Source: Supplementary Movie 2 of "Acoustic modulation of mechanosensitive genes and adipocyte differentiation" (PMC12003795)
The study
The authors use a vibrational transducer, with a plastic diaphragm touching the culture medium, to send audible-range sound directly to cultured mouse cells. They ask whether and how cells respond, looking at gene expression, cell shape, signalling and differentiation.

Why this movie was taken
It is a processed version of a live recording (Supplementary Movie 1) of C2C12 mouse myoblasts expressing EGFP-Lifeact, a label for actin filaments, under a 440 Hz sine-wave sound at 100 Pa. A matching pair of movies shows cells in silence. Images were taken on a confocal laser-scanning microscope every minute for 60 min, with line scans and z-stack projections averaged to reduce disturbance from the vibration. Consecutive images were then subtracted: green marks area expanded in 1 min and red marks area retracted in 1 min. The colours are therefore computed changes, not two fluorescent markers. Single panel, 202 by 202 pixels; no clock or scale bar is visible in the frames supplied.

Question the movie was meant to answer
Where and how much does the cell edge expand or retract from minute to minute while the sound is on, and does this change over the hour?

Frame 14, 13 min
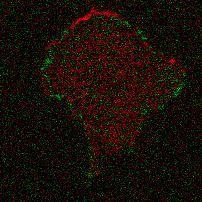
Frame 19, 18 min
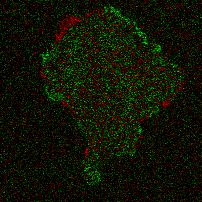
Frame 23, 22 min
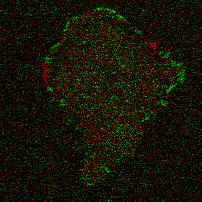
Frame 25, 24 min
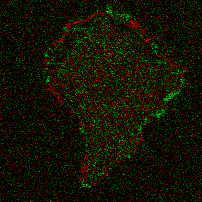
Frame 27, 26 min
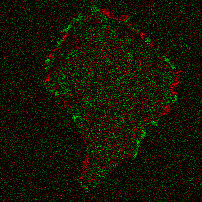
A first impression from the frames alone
Late spreading fills concave edge between nearly fixed extreme points. After the bulge pushes out in the first ten minutes or so, its outermost point, the outer lobe and the front tip flicker but end close to where they were. The tail tip moves out modestly. Most lasting area instead comes from concave stretches: the notch beside the tail process, the gap behind the bulge, and the margin tailward of the lobe. The cell changes from an irregular star to a smooth teardrop. In other adherent cells, concave arcs between adhesions are held by contractile actin bundles. Here the extremes may be pinned by adhesions while the arcs between them relax or receive slow, curvature-dependent protrusion. This would mean spreading follows the local shape and tension of the edge more than its protrusive activity. The notes report each filling event separately but not this shared geometry.

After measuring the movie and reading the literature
Spreading cell fills its hollows, corners stay put
In one sound-exposed muscle-precursor cell, the outermost corners nearly stop advancing after about 25 minutes while the hollow stretches of edge between them fill in; on part of one hollow new sheet grows past an old actin cable, on another part the cable moves outward with the edge.

The first reader saw a star-shaped cell become a teardrop, with late gains in the hollows between nearly fixed corners. What cannot be tested comes first: adhesions, myosin and tension were not imaged, and there is one sounded cell, so pinning, relaxation and any role of sound remain inference.

The geometry is real in that cell (1 of 1 sounded, 3 of 3 hollows). The outer lobe pushes out first and solidity falls from 0.85 to 0.82 by 15 min, then climbs to 0.93. From 30 to 50 min cell area rises by about 2060 px and the hull by about 670. The subtraction movie agrees: after 25 min net gain is largest on the left concave margin, and near zero or negative at lobe and front, though the bulge still gains a little. Against the claim, the hull grows nearly as much as area over the whole hour, the tail tip moves about 26 px, mostly before 25 min, and uniform growth would give much of the smoothing (solidity 0.88 predicted, 0.93 observed). 'Nearly fixed extremes' therefore applies only late.

The mechanism is mixed. On the bulge side of the left hollow an old actin bundle can be followed in every frame and moves 3-4.5 px while the edge advances 20-23 px, so new sheet formed outside it. Half-closure of this hollow passes from 32 min near the bulge to 42 min farther along. The notch is webbed when the tail foot widens and meets the body. These favour protrusion. On the tail side, however, bundle and edge move outward together, as a carried or relaxing cable would. I first took the right margin to overshoot its chord; with better chords it ends about on the chord, and I withdraw that argument.

Earlier shape predicts edge motion in only 3 of 8 time windows; the silent cell reaches p 0.04 in 1 of 8. The silent cell neither grows nor smooths, but it is a differently shaped single cell.

Fig. 3a of the paper already shows the filled flanks, and its text notes smooth lamellipodial expansion, without analysing concavity. The nearest paper opened describes fibroblasts extending points and filling veils between them. Epithelial gap edges show fewer lamellipodia where concave, a contrast resting here on one cell.

Verdict: a confirmed observation of mostly ordinary spreading. Next: measure solidity and closure order in the other sounded cells behind Fig. 3c, with paxillin and myosin markers.

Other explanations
1. Relaxation of contractile arcs between pinned extremes as the main driver (the reader's idea): about 20%. For: bundle and edge move together near the tail; both margins end close to their chords (left median -3.5 to +0.5, right -3 to +4 for lobe-to-corner chords). Against: nearly stationary bundle with new sheet outside it on the bulge side. Untested: adhesions, myosin, tension.
2. Uniform outward growth smoothing a star: about 10% as a full account. For: predicts solidity 0.88-0.89 and over half the gain inside the hull. Against: observed 0.928; hull growth 1559 px against 2466 predicted for 25-60 min.
3. Segmentation, focus or drift artefact: under 5%. Four settings agree, the subtraction movie agrees, notch signal rises to 3x background.
4. Ordinary edge fluctuation (regression to the mean), about 5% as a full account: explains part of the curvature correlation, since the silent cell also reaches 0.30-0.31 in 2 of 8 windows; does not explain the lasting rise in solidity.
5. A sound-specific rule (not exclusive of the above): cannot be judged from 1 sounded and 1 differently shaped silent cell.

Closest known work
Nearest opened: PMC3817791 (passages read). Rac-null fibroblasts spread by filopodia, then cytoplasmic veils between them; concave and convex lamellipodial outlines are scored as weaker and stronger Rac response. Same: extend points, then fill between. Differs: those cells lack lamellipodia, no sound. Left as new: only the late order of events in this cell and an edge bundle bypassed on part of one hollow.
PMC12003795 (source, opened): same cell, area growth and smooth edges; no geometry analysis.
PMC10482382 (opened): model and MDCK colonies; actin cables at concave fronts, adhesion-based crawling at convex. Same: cable along a concave margin. Differs: multicellular; here partly bypassed.
PMC12527913 (opened): lamellipodia less frequent at concave MDCK gap edges. Differs: collective, opposite preference.
PMC7374753 (abstract only): lateral protrusions on fibres followed by lamellum; different setting.
Concave arcs between adhesions as contractile bundles in single cells is recalled from memory; searches did not return the papers I had in mind, so not tested.

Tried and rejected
- Chord overshoot on the right margin as evidence against relaxation: depended on drawing the chord to the tail tip (+6.5 median); gone with lobe-to-corner chords. Withdrawn.
- Filling from both ends equally: fixed-depth arrival times give a V partly by geometry; normalised closure shows mainly a bulge-to-tail order.
- Curvature-velocity correlation as a general rule: significant in 3 of 8 windows, and 1 of 8 at p<0.05 in silence.
- Silent cell as a matched control: elongated and not growing.
- Notch as a threshold artefact of dim frames: rejected.
- Whole-hour version of the claim: hull grows nearly as much as area.
- First arc script failed at its intensity printout; intensity measured in a check.

